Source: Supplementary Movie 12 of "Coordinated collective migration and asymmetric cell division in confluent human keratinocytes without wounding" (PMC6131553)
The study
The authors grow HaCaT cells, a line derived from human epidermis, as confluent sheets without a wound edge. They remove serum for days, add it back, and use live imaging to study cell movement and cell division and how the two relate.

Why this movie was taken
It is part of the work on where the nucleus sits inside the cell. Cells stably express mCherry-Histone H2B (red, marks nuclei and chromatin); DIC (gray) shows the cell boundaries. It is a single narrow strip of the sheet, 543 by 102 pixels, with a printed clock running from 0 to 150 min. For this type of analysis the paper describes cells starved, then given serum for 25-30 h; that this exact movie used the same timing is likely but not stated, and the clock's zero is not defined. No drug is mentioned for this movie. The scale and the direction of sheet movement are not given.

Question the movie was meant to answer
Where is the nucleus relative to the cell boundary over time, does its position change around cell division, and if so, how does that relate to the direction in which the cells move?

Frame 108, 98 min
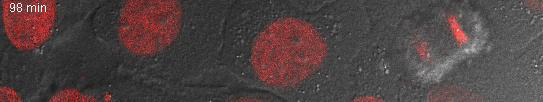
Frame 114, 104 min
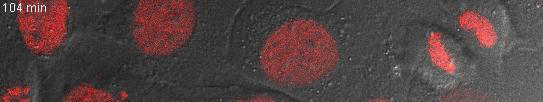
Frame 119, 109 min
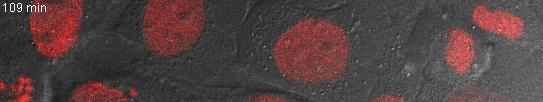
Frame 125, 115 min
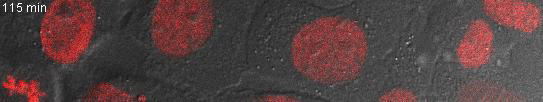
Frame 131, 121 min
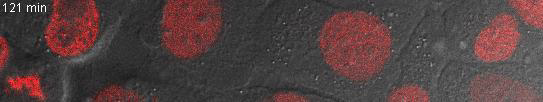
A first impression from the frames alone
Small extranuclear H2B-positive bodies travel with an interphase nucleus, possibly micronuclei. The frames show a compact H2B-bright spot just ahead of this nucleus at 95-98 min. It keeps roughly the same spacing while both advance to 115 min. From about 127 to 140 min, several weaker specks lie on the same leading side. The notes do not mention this. Moving with the nucleus suggests a body inside the same cell rather than fixed debris. It is known that lagging chromosomes and chromatin bridges leave micronuclei, which can rupture or fragment. My inference is that this cell carries micronuclei from an earlier faulty division, and that the change from one spot to several specks is fragmentation or focus drift. Serum release may push damaged cells back into cycle, but that is a guess. Apoptotic chromatin taken up from a neighbour is the main alternative.

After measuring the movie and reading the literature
A micronucleus-like speck beside one keratinocyte nucleus
In one skin cell a small histone-bright speck is clearly seen for about 23 minutes just ahead of a nucleus; it is probably an ordinary micronucleus or nuclear bud, though no test here can show which, and similar specks were seen in two of five other movies opened.

Micronuclei are small separate packets of chromatin, usually left by a chromosome that lagged or bridged in an earlier division. The first reader thought one cell carried such a body and that it later broke up. The tests that would settle this (a z-stack, an envelope marker, the uncropped field, the preceding division) cannot be run on this film. The one ownership test that could be run, shared motion, does not discriminate.

What is seen is one body at one nucleus. From frame 103 to 126, about 23 minutes, it stands at 47-104 units of red excess, while the brightest sampled cytoplasm is 9-18. It is red, unlike the white granule beside it, and about 7 pixels wide. Faint signal in the same position at frames 85-90 may be the same body.

Several measurements count against a firm reading. The body moves at 2.04 pixels per frame and an unrelated nucleus at 1.87, with steadier spacing to that nucleus than to the supposed host. The gap to the host changes from 6-7 to 11-17 pixels. The signal between them fills to about half the body's value near frame 117, so a neck is possible. Later the host fades to a crescent and a second nucleus rises beside the body.

The change from one spot to several is not supported. After frame 127 I see one weaker body while the nucleus dims too, which suggests focus; neither focus nor spot number was measured.

Similar bodies occur in 2 of 5 other movies opened: two in Movie 15 and, in Movie 13, a stalked bud at one nucleus and beads at another. None was recognised in Movies 7, 14 or 17, but they were only sampled, so the unstarved Movie 14 is no negative control and a serum effect is untested.

The source paper does not mention this in the text searched or in the supplements searched by keyword. Fig. 4e, its kymograph of this movie, misses the body. Micronuclei in HaCaT are established (PMC9788386). Live histone films in HeLa show micronuclei and buds forming after bad divisions (PMC2851613) and mostly persisting (PMC7502055).

My conclusion for this one cell: a micronucleus or nuclear bud, about 70%. Its origin, envelope state, host and any link to serum are untested. Nothing new is left beyond another example.

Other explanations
Bud or lobe of the same nucleus (about 25%, included above): for - valley 20-30 at f114-123, a shoulder on that side of the nucleus, stalked bud in Movie 13; against - valley near background at f105 and f129-132.
Part of, or body owned by, the second nucleus below (about 15%): for - that nucleus emerges beside it at f145-160 while the first falls behind; against - at f108-121 the body looks like a closed spot with its lower side in view. Earlier ownership cannot be tested.
Engulfed or extracellular apoptotic chromatin (about 10%): for - motion does not exclude it, since the neighbour moves at nearly the same speed; against - no dying cell noticed in the strip (by eye, no search run).
Autofluorescent or other red non-chromatin material (about 5%): against - strong red excess and difference from nearby white granules; no spectral control.
Noise or codec: excluded for f103-126; not excluded for the weak 'several specks' or the faint f85-99 signal. Repeated frames 22-30 lie outside the window.

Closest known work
Nearest: PMC9788386 (opened, passages): micronuclei scored in HaCaT with vehicle controls and a background frequency. Same line and structure; differs in being a genotoxicity screen scoring binucleate cells, not a live migrating sheet.
PMC2851613 (opened, passages): live HeLa H2B-GFP; micronuclei form from lagging chromatids or bridges and are kept for up to a cycle; buds also seen. Same live histone approach; other cell, hydroxyurea.
PMC7502055 (opened, passages): most micronuclei persist unaltered in HeLa-H2B-GFP; degradation and extrusion rare or never. Fits persistence.
PMC3206950 (opened, passages): serum induces blebbing and nuclear budding within 1-10 min; here serum came 25 h earlier.
PMC6679434 and PMC8080619: abstracts only.
Left as new: nothing beyond one more example, in a moving HaCaT sheet.

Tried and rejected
Co-movement as proof of the same cell: nucleus C moves almost alike and keeps a steadier spacing. Fragmentation: not seen by eye, not counted. First background SD of 10-33 included dividing cells and nuclei; replaced by a masked one. Leading-edge tracking failed after f141 as the nucleus dimmed, and gaps of 49-64 px from then on are not used; a check peaks after f145 jump to the second nucleus. The body track was guided by hand-set positions, so it shows where signal is, not independent identity. Small-object screen in Movies 13/14: mostly cut nuclei. Movie 15 track found no object at f30 and merges with a bright nucleus by f62; later frames read by eye. No count by serum condition was possible.

